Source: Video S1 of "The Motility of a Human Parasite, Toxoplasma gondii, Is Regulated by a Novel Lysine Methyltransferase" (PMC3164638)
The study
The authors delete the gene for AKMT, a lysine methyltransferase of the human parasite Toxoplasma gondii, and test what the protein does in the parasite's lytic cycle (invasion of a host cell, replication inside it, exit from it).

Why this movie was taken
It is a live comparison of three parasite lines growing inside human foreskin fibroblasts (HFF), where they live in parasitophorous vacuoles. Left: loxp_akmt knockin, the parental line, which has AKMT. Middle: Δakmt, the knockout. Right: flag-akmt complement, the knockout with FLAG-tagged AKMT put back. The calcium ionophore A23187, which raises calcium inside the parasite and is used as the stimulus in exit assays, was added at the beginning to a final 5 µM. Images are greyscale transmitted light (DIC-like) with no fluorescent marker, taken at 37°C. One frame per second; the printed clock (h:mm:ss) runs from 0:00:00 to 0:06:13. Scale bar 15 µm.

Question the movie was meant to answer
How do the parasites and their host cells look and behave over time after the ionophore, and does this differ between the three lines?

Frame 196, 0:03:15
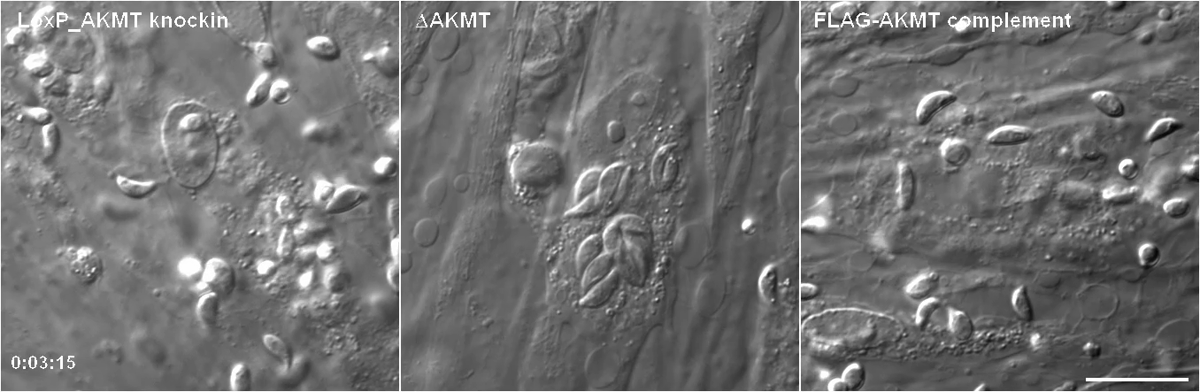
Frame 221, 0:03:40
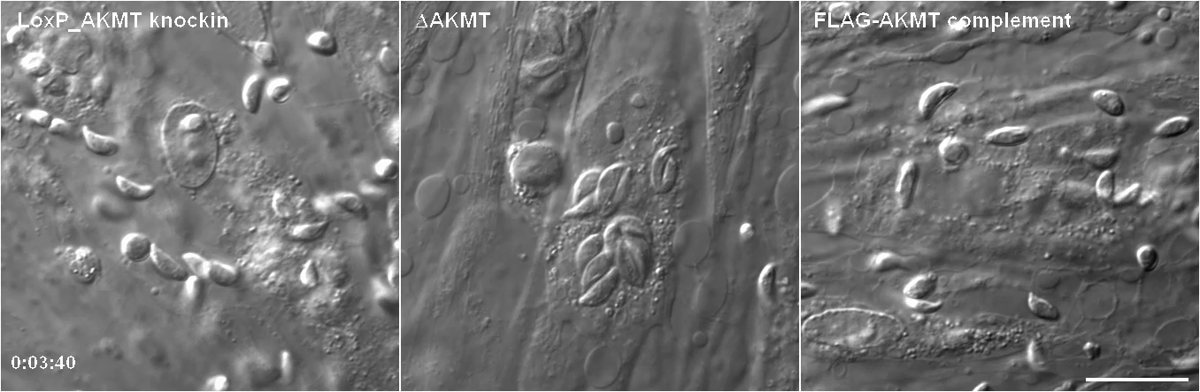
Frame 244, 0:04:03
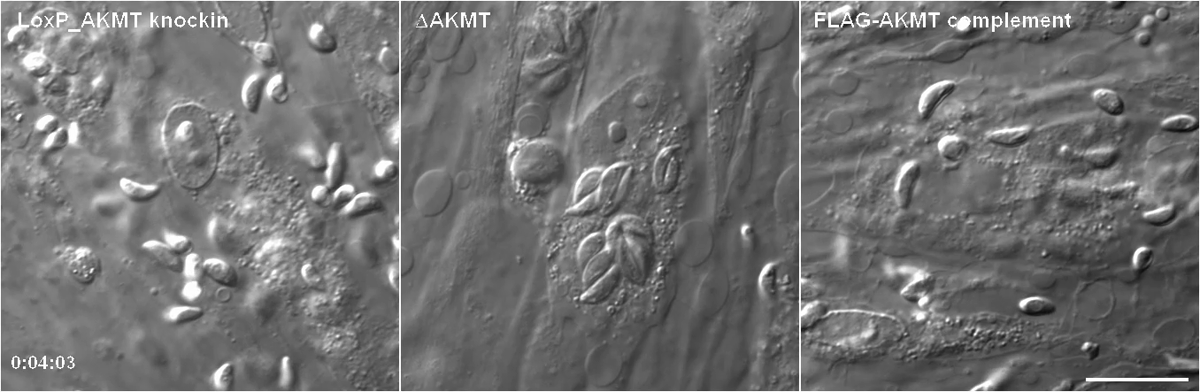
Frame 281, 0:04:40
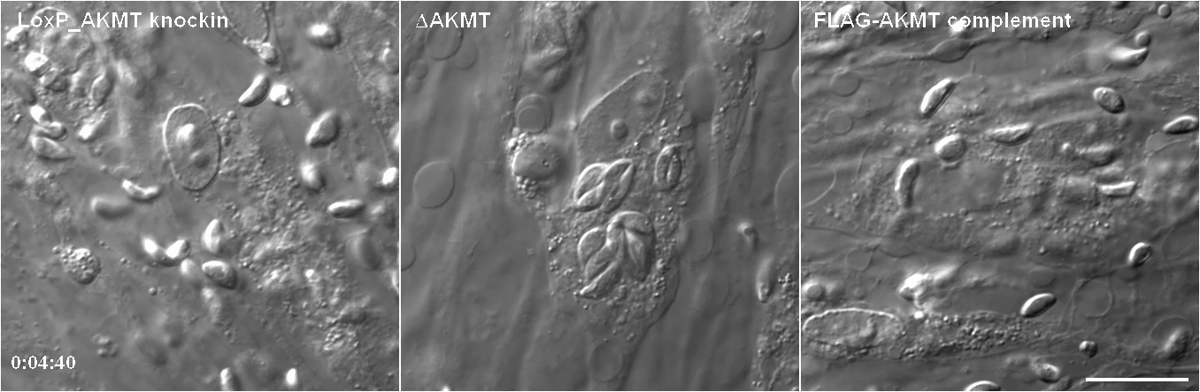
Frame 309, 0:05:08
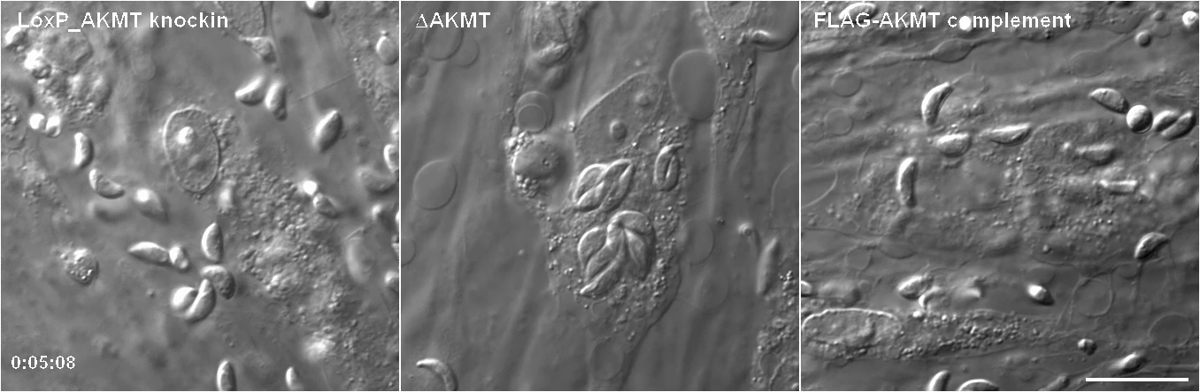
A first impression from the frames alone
A parasite-sized body appears over or inside a host nucleus and stays within its outline to the end. The nucleus has a complete outline and no bright upper body at 2:24 and 3:01. A bright body occupies its upper part at 3:11, having slid there within about two seconds according to the earlier note. It is still within the outline at 3:40, 4:03, 5:08 and 6:13, while free parasites around it keep moving. A parasite lying on top of the cell might be expected to pivot or leave during three minutes. Intranuclear tachyzoites have been reported in other work, so entry into a permeabilised nucleus is possible. A parasite stuck on the surface or a newly focused nucleolus are the simpler explanations.

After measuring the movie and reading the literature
A Toxoplasma parasite may enter a host nucleus
In one exposed nucleus of a burst human cell, a parasite-like body moves in across the nuclear edge over about ten seconds and then stays and turns within the outline for the last three minutes, but the movie cannot prove that it is inside rather than above or below.

What would settle this, the depth of the body relative to the nuclear envelope, cannot be measured in this single-plane movie, and the two substitutes I tried did not work. What follows is one event in one nucleus.

About two minutes after ionophore the parental parasites have burst their host cell and its nucleus lies bare, with two nucleoli. From about 2:47 a rounded, granule-coated object sits against its right rim. Between 3:00 and 3:12 contrast falls outside the rim and rises inside it, and the body then swings abruptly into the upper half while the rest of the nucleus and the background stay still. It is therefore not a focus change, a splice or a nucleolus; both nucleoli are still there afterwards. The first reader's two-second slide is only the last step.

It then stays. With a search area extending well beyond the nucleus, its bright part lies inside the outline in 177 of 182 frames; the five exceptions are one defocused frame and four when another bright parasite lies at the rim. It turns at least twice without leaving. Its visible part is 3.5-5 um long, shorter than free parasites, as a tilted tachyzoite would be (inference).

By eye the crossing looks like a squeeze through a narrow ring. The measurement does not support that: a waist criterion is met in 5 of 11 crossing frames but also in 14 of 24 frames with no body there. By eye the body is as sharp as the nuclear outline, and a parasite overlapping the rim later is blurred; but the sharpness numbers overlap and do not rank depth. The nucleus neither visibly ruptures nor changes area beyond fit scatter.

I put entry into the nuclear space, including a pocket of pushed-in envelope, at about 55%. A parasite above, below, or under membrane remnants at the rim takes about 38%. Piercing, an existing tear and invagination are all untested. The other two movies offer no comparable nucleus, so I claim nothing about frequency or about AKMT.

The source paper does not discuss it in the passages read, though Fig 5A prints the end state unlabelled; Figs 7, 8 and 10 do not point to anything similar. Intranuclear Toxoplasma is already in the title of a 2005 paper I could not open. The nearest paper opened concerns constriction at ordinary host-cell invasion. What may be new is seeing the crossing live. Test: fluorescent parasites, a lamin marker and fast z-stacks, scoring every bare nucleus.

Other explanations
1. Parasite above or below the nucleus, in a surface groove, or under residual membrane (about 38%). For: two-dimensional DIC; parasites do overlap this nucleus; a bright strand and granules cross the rim at the entry site from f142, so remnants could shape an apparent waist; waist and sharpness measures inconclusive. Against: three minutes of turning with containment in 177 of 182 frames, and sharpness by eye together with the outline.
2. Debris or chromatin moved by flow (about 5%). For: no marker. Against: local abrupt motion with the rest of the nucleus still, and later turns.
3. Nucleolus coming into focus (<2%). Against: moved in from outside; both nucleoli persist.
4. Splice, focus or compression artefact (<1%). Against: checks.

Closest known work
Nearest paper opened: PMC6893294 (passages), constriction of the parasite and of the parasite's own nucleus at the ring junction during invasion. Same: squeezing through a narrow ring. Differs: it is host-cell entry, not host-nucleus entry.
Nearest by subject, not opened: Barbosa et al. 2005, J Parasitol 91:182-184, "Absence of vacuolar membrane involving Toxoplasma gondii during its intranuclear localization", seen only as a reference in PMC3116462 (passages). From the title it establishes intranuclear localisation; whether it describes entry I could not check.
PMC10433743 and PMC7768002 (passages): nothing on parasites in the host nucleus. PMC2963283, PMC8247013 (openings only): sporozoite traversal of cells.
Left as possibly new: a live sequence of the crossing, in a bare nucleus of a lysed cell. Ten searches found no open paper with this.

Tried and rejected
Waist as a measurement: met in 5 of 11 crossing frames but in 14 of 24 body-free frames, so rejected as evidence (noisy already). Sharpness as a depth gauge: body ratio 0.44-0.63 overlaps the blurred control 0.36-0.51, and the refocus at f294-303 is contaminated by debris. First containment measure: mask cut at 0.9 radius, so circular; replaced by a check. Changed-pixel test at f278-282 and f312-330: contaminated. Nuclear area as a sign of rupture: no clear change, fit scatter 74-97 um2. The bright strand at the rim from f142 as a probing tip: rejected, as the neighbouring parasite leaves and the strand stays. S2 and S3: no comparable nucleus.

